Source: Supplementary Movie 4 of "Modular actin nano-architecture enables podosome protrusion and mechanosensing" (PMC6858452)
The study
The authors use super-resolution and live imaging of human monocyte-derived dendritic cells to study podosomes, small adhesive, protrusive structures with an actin-rich core and a surrounding ring containing vinculin, on stiff and soft silicone (PDMS).

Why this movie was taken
It shows image-correlation analysis (twSTICS) of a live cell on stiff PDMS (about 800 kPa). The cell expresses Lifeact-GFP (labels actin) and vinculin-mCherry, both shown in grey. The panels carry no channel labels; from their appearance, left is probably actin and right vinculin, in the same field. Overlaid coloured arrows are calculated, not fluorescent: they give the direction of local signal movement, with size and colour representing its speed. Each is calculated over a 10-frame (2.5 min) window; some may be noise. Airyscan confocal, one image per 15 s; printed clock 0 to 22 min. A scale bar is drawn but its length is not stated.

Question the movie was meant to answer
Do the actin and vinculin signals show directed movement in the podosome cluster on a stiff substrate, and if so where, when and in what directions?

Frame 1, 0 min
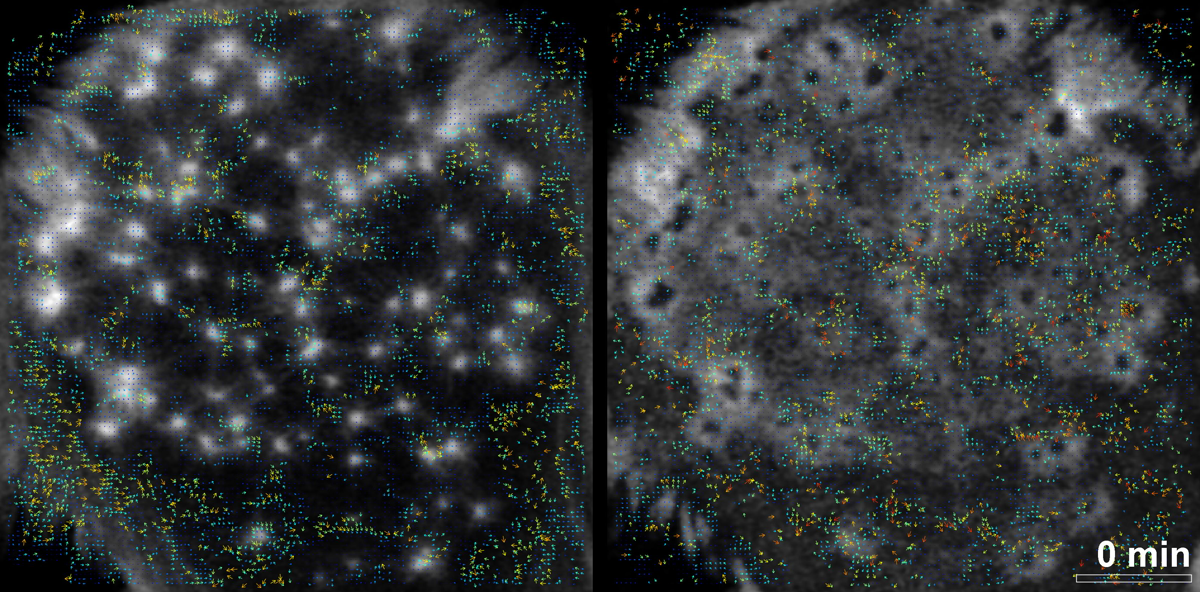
The ventral membrane of this dendritic cell carries more than a hundred podosomes, each a column of branched, Arp2/3-nucleated actin that pushes on the substrate while a surrounding adhesive ring, where vinculin links integrin-bound talin to actin, resists that push. From other work, actomyosin filaments radiate from the cores and connect neighbours, so a cluster can share tension (PMC5062568); cores turn over within minutes. On stiff PDMS, the experiment asks whether this network carries actin and vinculin in coordinated flows or whether each podosome fluctuates locally.

The cluster is already assembled. Lifeact marks many discrete cores, with faint fibrous actin between some of them, and vinculin is excluded from many matching spots, most clearly near the cell margin, where it encircles dark cores. Vinculin also spreads diffusely between podosomes, probably part cytosolic. At the margin, actin and vinculin concentrate together in broader, streaked patches, which may be focal-adhesion-like contacts or ruffling edge.

The first vectors suggest local motion rather than a cluster-wide stream: most cores carry near-zero vectors, while faster patches sit beside some cores and point in differing directions. Vinculin vectors are more scattered still. Fast actin vectors are about three times denser in dim regions at and beyond the cluster edge than within it, so many of those are probably noise; persistence will be the test. Each map pools about a minute either side of its image, so vectors can reflect changes that have not yet happened.

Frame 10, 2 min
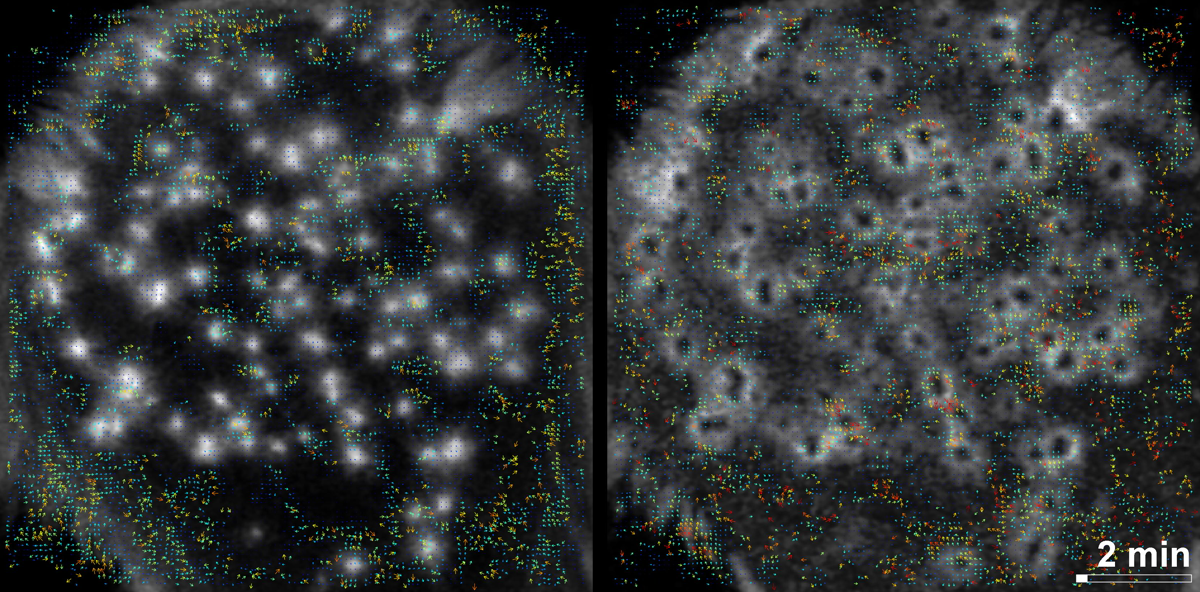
The cluster is maturing while its podosomes keep turning over. In the interior, actin cores have become larger and brighter, and vinculin has gone from a diffuse haze to distinct rings around them, first along the row leading inward from the marginal contact, then across the lower and right-hand cluster. Probably, core growth loads the surrounding actomyosin filaments, and tension on talin exposes vinculin-binding sites. A slight focus shift could sharpen both signals, but it would not readily explain the opposite local changes: an isolated lower podosome loses its core and vinculin together, while broad marginal actin opposite the row's contact gives way to discrete cores.

Actin vectors still favour local movement. Patches beside the central cores last several frames, then weaken or shift, while many core centres stay near zero. Because the analysis windows overlap, such short persistence is weak evidence for sustained flow. Fast vinculin vectors near some newly distinct lower rings may partly reflect assembly rather than transport. No cluster-wide stream is evident.

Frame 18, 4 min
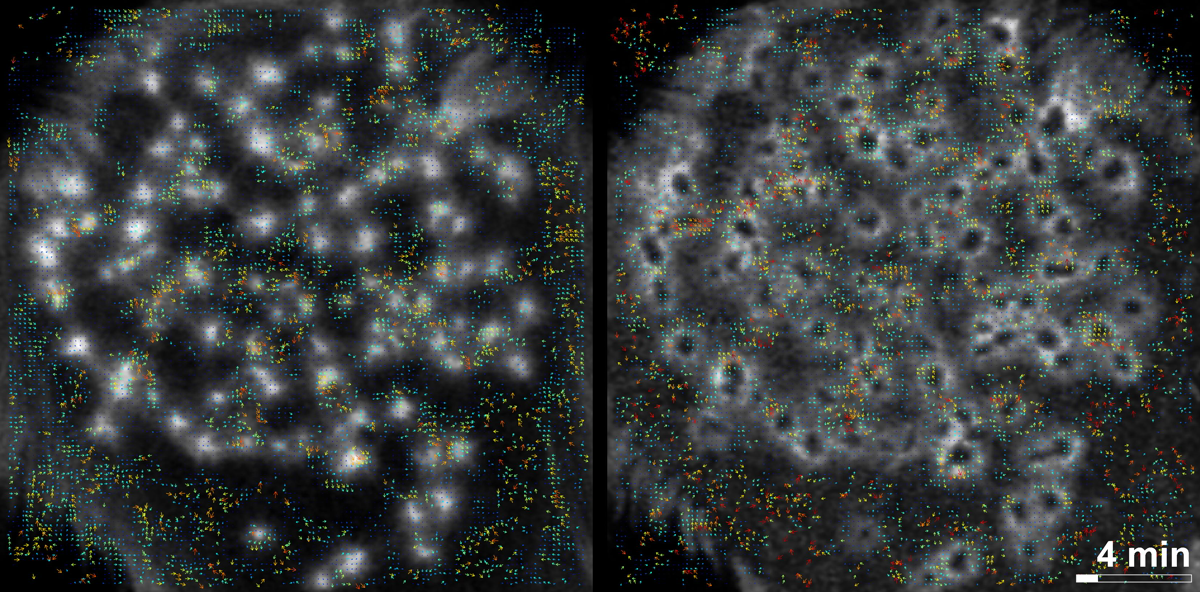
The cluster keeps its overall layout by exchanging podosomes rather than moving as a sheet. Left of centre, one core grows inside a distinct vinculin ring by about 3 min, just before its bright close neighbour collapses; within about a minute of its own peak, that core is dimming too and its ring has largely dispersed. Such coupled loss fits ring vinculin depending on core-generated tension, though the order cannot be resolved here. At the formerly lost lower site, actin gathers again with only a vague vinculin haze, so that loss was not permanent. Elsewhere vinculin tightens into sharper rings, notably in the crowded right-hand group, as the fan-like marginal actin fades and the vinculin spread through the same fan thins with it.

The cluster's apparent motion is also picking up: fast actin vectors, which covered about 3% of it until now, cover nearly 9% by the end, concentrated where cores fade, appear or shift, while the vinculin share rises only slightly. Near the left margin, fast actin and vinculin patches coincide between neighbouring podosomes, a candidate for coupled movement along connecting filaments. Their directions still vary locally, however, and turnover alone could generate such vectors, so cluster-wide flow remains unsupported.

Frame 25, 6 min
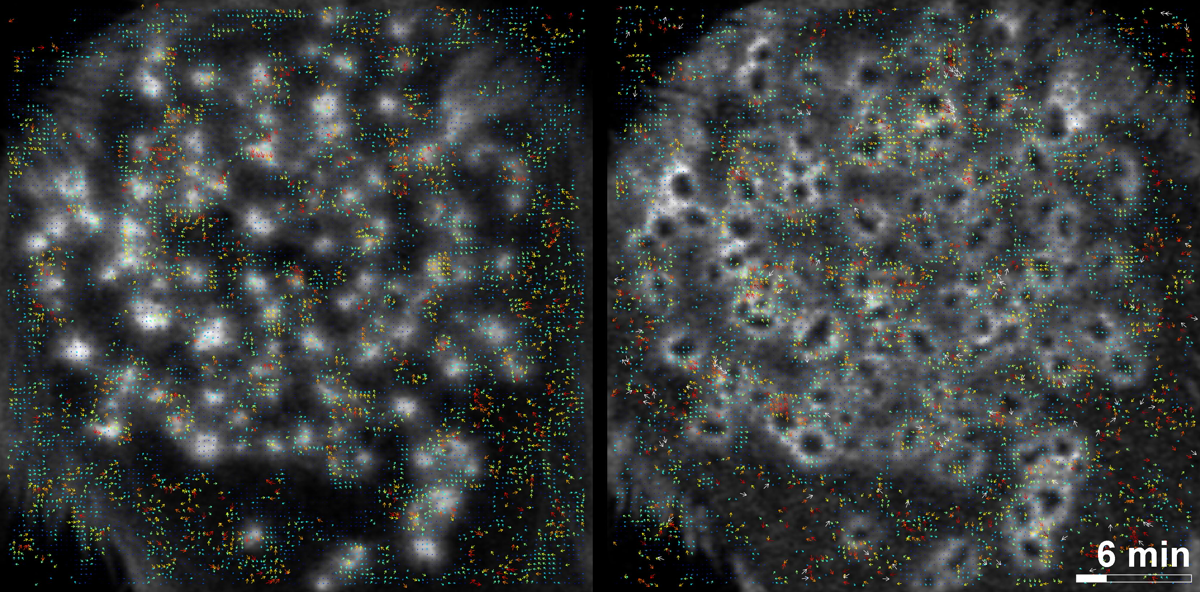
The cluster is redistributing its podosomes: sites in the left interior strengthen while others nearby dissolve. Two cores there swell over about a minute and then stay large, and each becomes framed by distinct vinculin. Meanwhile, the bright podosome on the lower border loses most of its core and its ring disperses, and the crowded right-hand group loses its sharp vinculin network. The detached lower-right group instead gains actin and stronger rings. Opposite changes within one cell argue against a simple focus shift; probably local actin assembly and tension vary, perhaps with neighbours competing for shared components.

The coupled left-margin vectors fade early, which weakens that candidate for sustained flow. A fast actin patch now persists in the upper-left interior, where cores are rearranging, and vinculin shows its own fast patches centrally and near the lower-left rings. The two sets match only partly and point in mixed directions, so movement still looks local and episodic, and is hard to separate from turnover.

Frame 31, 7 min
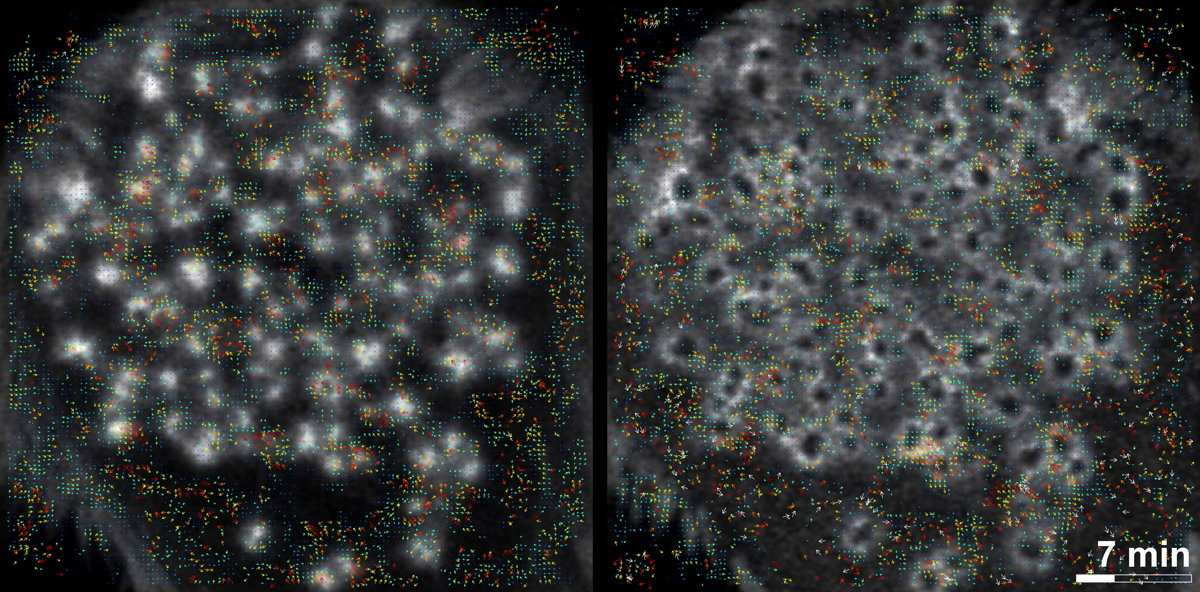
The cluster's podosomes are dissolving and being replaced within about a minute, so the gains of the last interval were short-lived. The two large left-interior cores break up: the right one fades first, the left one later, and their vinculin frames disperse while a core just above them strengthens. In the detached lower-right group, the lower cores and vinculin weaken, while the upper actin resolves into smaller separate cores. Meanwhile the isolated lower podosome gains actin and a clearer ring, and cores and rings strengthen along the right edge as left-margin vinculin declines. Probably local actin assembly sets how much tension each ring bears.

The cluster as a whole has become much more restless. Fast actin vectors now cover about 15% of it, against 3% in the first minutes, and fast vinculin vectors about 13%, against 7%; the surroundings change far less, so faster podosome turnover is more likely than rising noise. They spread over the two failing cores, and a fast vinculin patch appears late at the lower border, where actin cores are growing. The earlier upper-central vinculin patch has faded. Fast signals therefore track podosome loss and gain, which could generate them without transport, and no shared direction emerges across the cluster.

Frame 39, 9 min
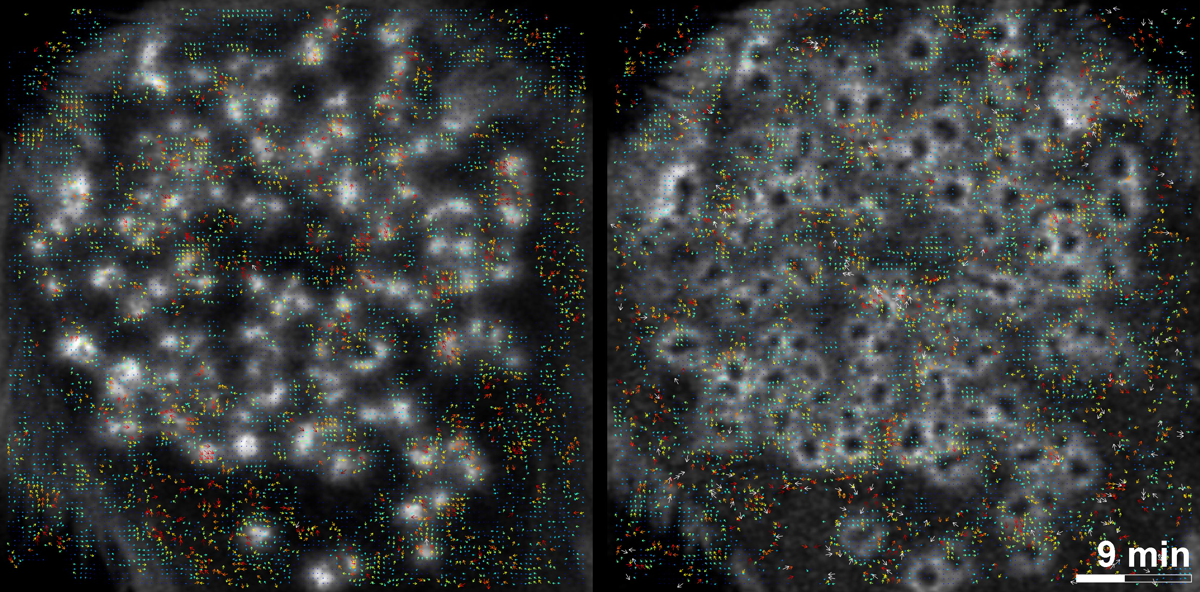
The cluster is running through short, local bursts of podosome growth and loss, and its centre is thinning as neighbouring sites strengthen. In the upper-left interior, cores swell together while vinculin condenses around them, then both disperse within about a minute; the lower-left group shows a similar joint rise and fall. This close pairing in time again fits rings loaded by core growth, probably across small neighbourhoods that share filaments. Around the centre, several cores dim, leaving an actin-poor gap where vinculin stays as haze with few clear rings. Toward the right edge, new cores appear and vinculin sharpens around them, as the group just below loses both, so this is not a uniform focus change. One right-central core gives way to a crescent of actin, perhaps a splitting podosome or several small cores.

Fast actin vectors gather along the opening gap and around the crescent, while fast vinculin vectors pass from the lower-right group to the centre. These patches mark remodelling sites but still share no cluster-wide direction.

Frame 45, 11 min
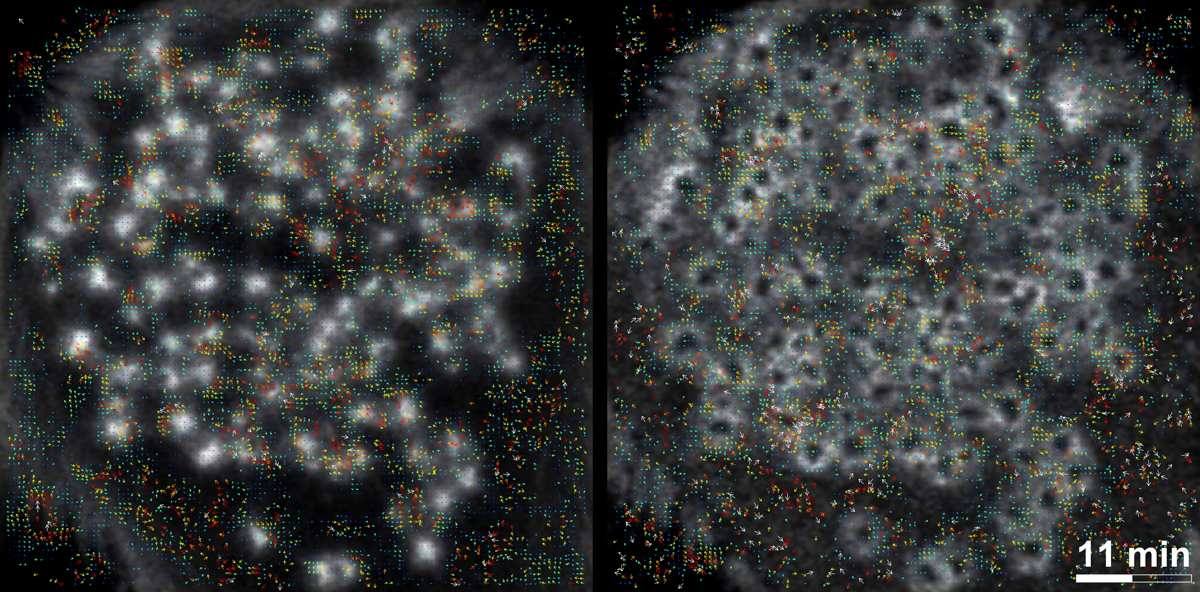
The cluster is building a new podosome inside the central actin-poor gap. A faint actin spot there brightens over about a minute into a compact core, without any visible neighbour moving in, so local Arp2/3-driven nucleation is more likely than splitting or migration. Vinculin reorganises in step: as the core brightens, a vinculin-poor hole with a slight rim forms around it, so core and ring seem to assemble together. Fast actin vectors surround this site from when the spot is barely visible, and fast vinculin vectors gather there soon after. Because each vector map also draws on the following minute, the early halo does not show that motion came before growth. The core itself stays in place, so the halo probably reflects growth or local exchange more than long-range transport.

Elsewhere, cores in the left interior and along the gap's lower border become brighter and more discrete, and several acquire sharper vinculin rings. The crescent breaks up beside a diagonal actin band, while right-edge cores and rings weaken. Fast patches thus still follow local remodelling, with no cluster-wide stream.

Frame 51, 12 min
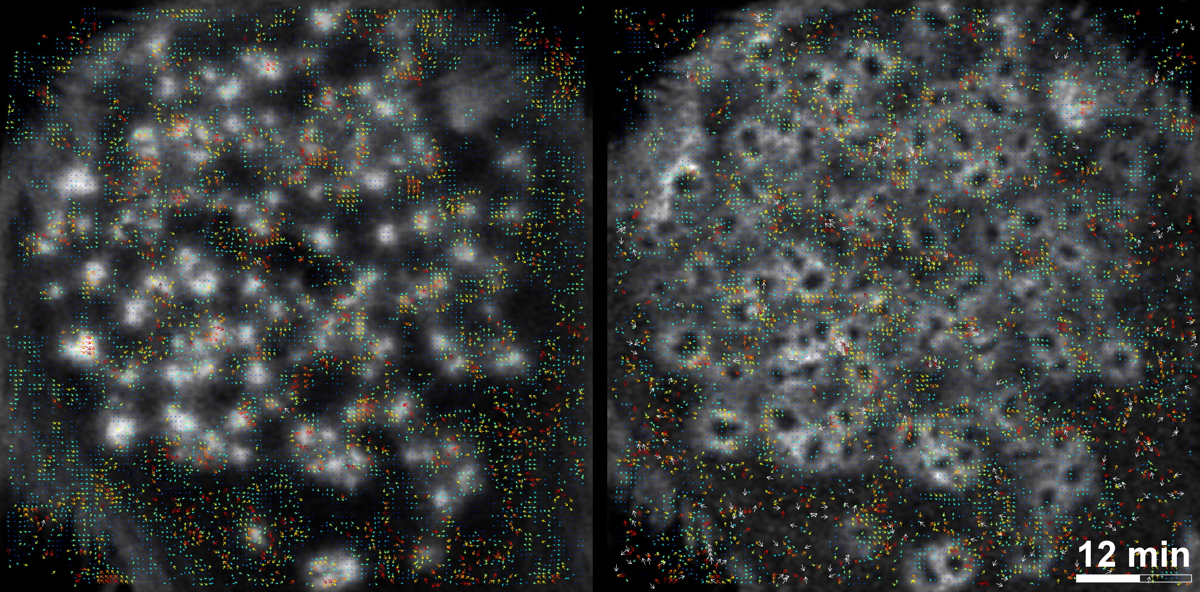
The cluster is shifting its podosome activity toward the lower left while older sites elsewhere disassemble. The core built in the central gap stays compact and in place, peaking within the interval, and a second core strengthens just to its right. The fast vinculin patch around the first core fades once its ring has formed, which suggests those vectors marked ring assembly rather than lasting transport.

Along the lower and lower-left border, actin cores stay strong or thicken and vinculin condenses into broad rings around them, probably as filaments there take up tension. In the upper-left interior, cores shrink and vinculin loses its sharp rings. The lowest core of the detached lower-right group collapses within about a minute: fast actin vectors cover it as it dims, and its ring opens into a partial rim that outlasts the compact core. That is a clear case of disassembly coinciding with fast vectors, and it hints that adhesive components can linger briefly after the core fails.

Other fast actin patches shift left of the gap core, beside a small emerging core, and into the thinning centre below. Directions remain local, with no cluster-wide stream.

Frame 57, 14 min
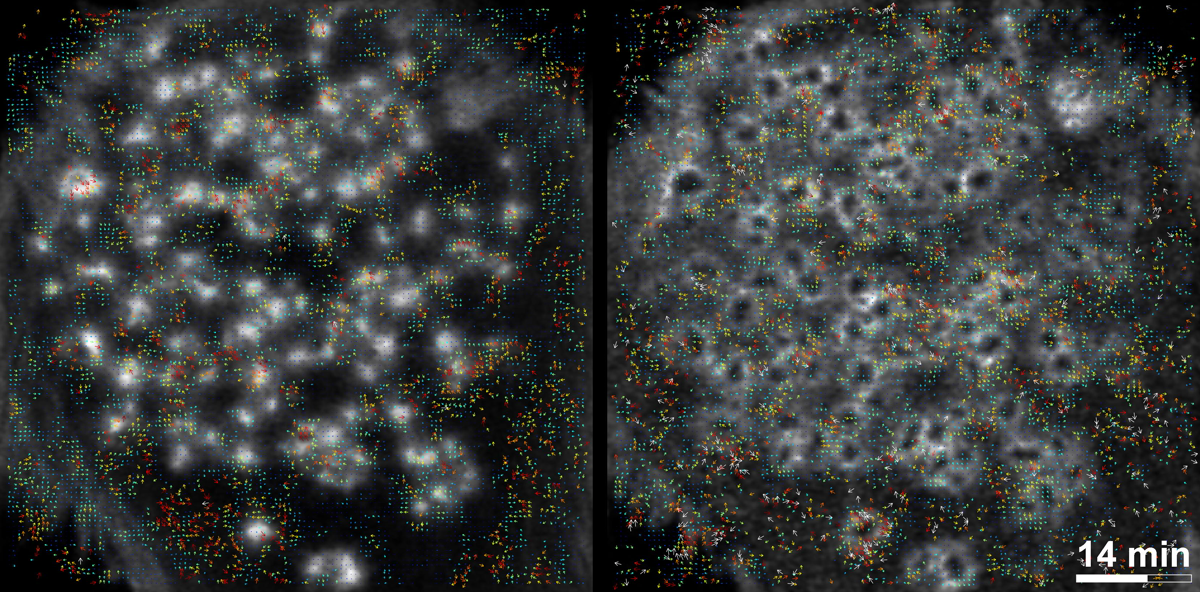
The cluster is reversing its recent shift: podosomes at the lower left shrink as sites across the upper interior and just below the gap rebuild. The core assembled in the central gap weakens without moving away, losing more than a quarter of its actin above background, but it survives as a smaller core with a faint vinculin-poor hole; its right-hand neighbour dims too. Fast actin vectors lie over the gap core during this dip. They had flanked it during growth, which fits actin turnover better than sustained transport, although the vector windows are too broad to say whether motion or dimming came first.

At the lower-left border, several cores weaken and the broad vinculin rings disperse, probably as tension on talin falls. Upper-left cores brighten and regain clearer rings, while cores strengthen below the gap, so loss and recovery again coexist. The right flank does not share in the recovery: actin there has fallen by about a third since 11 min, and an actin-poor area now separates the right-edge cores from the marginal contact. The isolated lower podosome becomes bright and compact; fast vinculin vectors surround it as its ring condenses, consistent with recruitment. Fast patches in the dark area beside it may be noise. No common direction spans the cluster.

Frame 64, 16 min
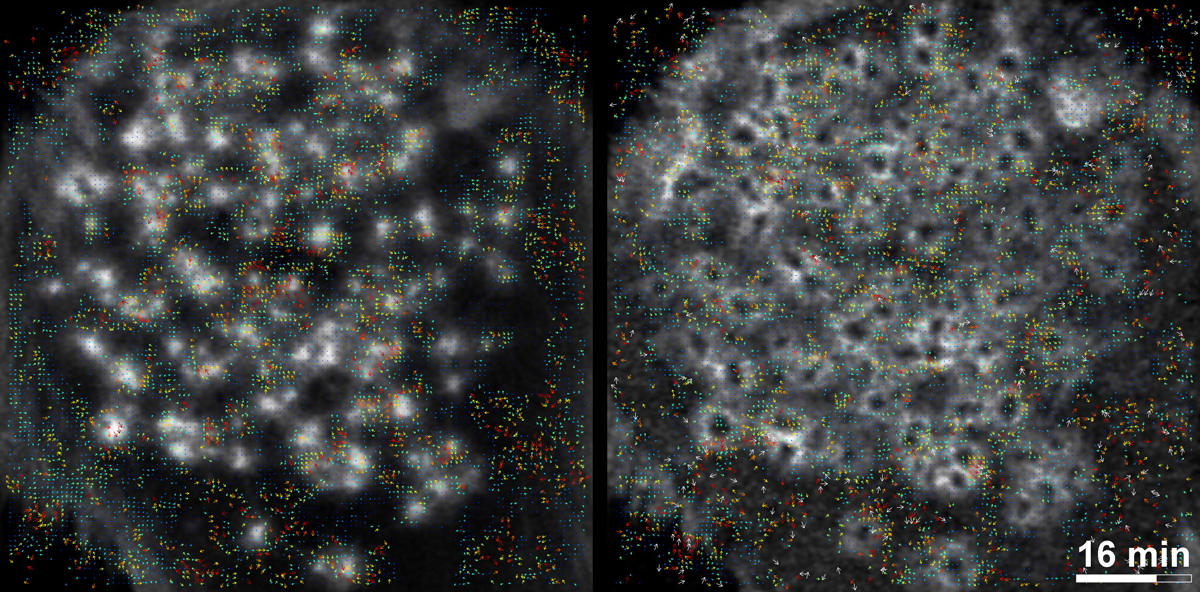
The cluster is again exchanging podosomes around its central gap. Just below the gap, vinculin briefly sharpens around the rebuilt cores, then loses its clear rings as those cores dim. Fast, mixed-direction actin vectors spread over these failing cores and persist to the end, repeating the association with disassembly. At the gap's upper edge a row of cores also breaks up. The core inside the gap, dimmed in the last interval, regains its brightness at the same place and its vinculin ring sharpens with it; fast vectors lie beside it. One podosome has therefore weakened and recovered without dissolving, consistent with renewed actin assembly on a retained site.

Left of the gap, a core thickens into an elongated mass and vinculin condenses beside it almost at once, within about half a minute, so core growth and adhesive loading are nearly simultaneous there. Farther below the gap, cores crowd together and their rings sharpen. Lower-left podosomes recover strong cores and vinculin, so their earlier decline was temporary; the isolated lower podosome loses actin and its ring weakens. The right flank keeps thinning, leaving fewer podosomes along that edge. Neighbourhoods thus seem to cycle out of step, still without a shared flow direction.

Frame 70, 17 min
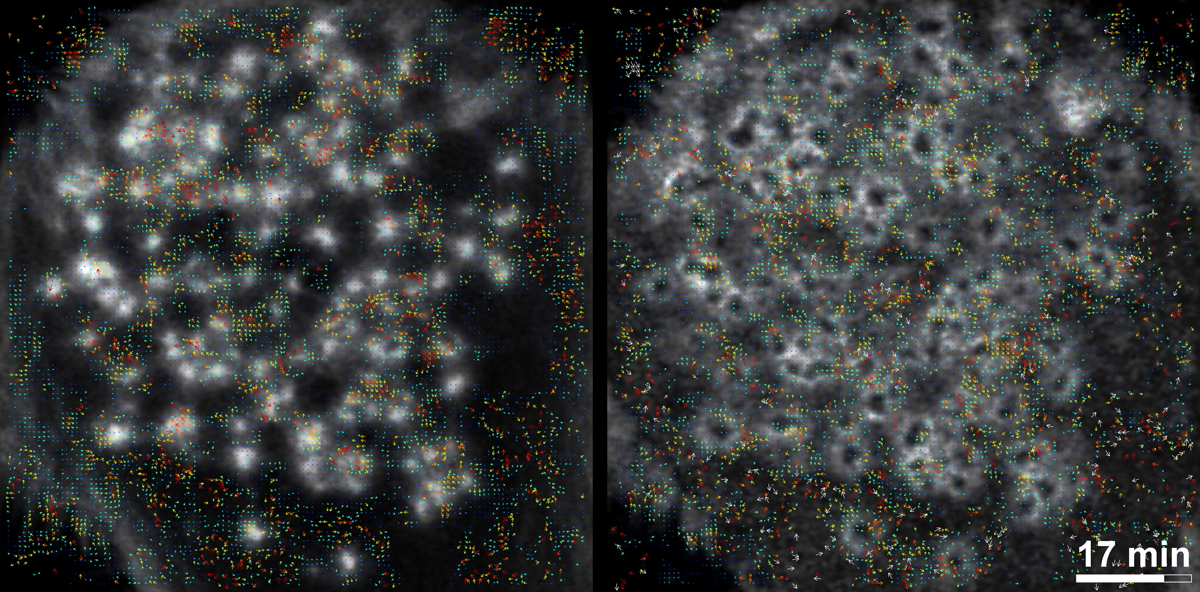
The cluster is again handing activity between neighbouring podosomes, and the last interval's gains left of the central gap have reversed. The elongated actin mass there dims to faint remnants within about a minute, as podosomes just left of it brighten into a tight group and vinculin condenses around them. The opposite changes could reflect competition for actin or relaxation of shared filaments, but this movie cannot separate those.

Below the gap, the crowded actin mass also dissolves and its vinculin rings blur, whereas lower left of it a fresh group of cores gains actin and vinculin. Along the gap's upper edge, the recently broken row rebuilds and a broad vinculin ring becomes distinct; right-edge podosomes recover too. Several strong lower-left cores weaken, and the dense vinculin beside them disperses.

Fast actin vectors accompany the rebuilding row as well as the fading sites, while fast vinculin patches include central haze without clear rings. Their mixed directions still favour asynchronous local turnover over a cluster-wide stream.

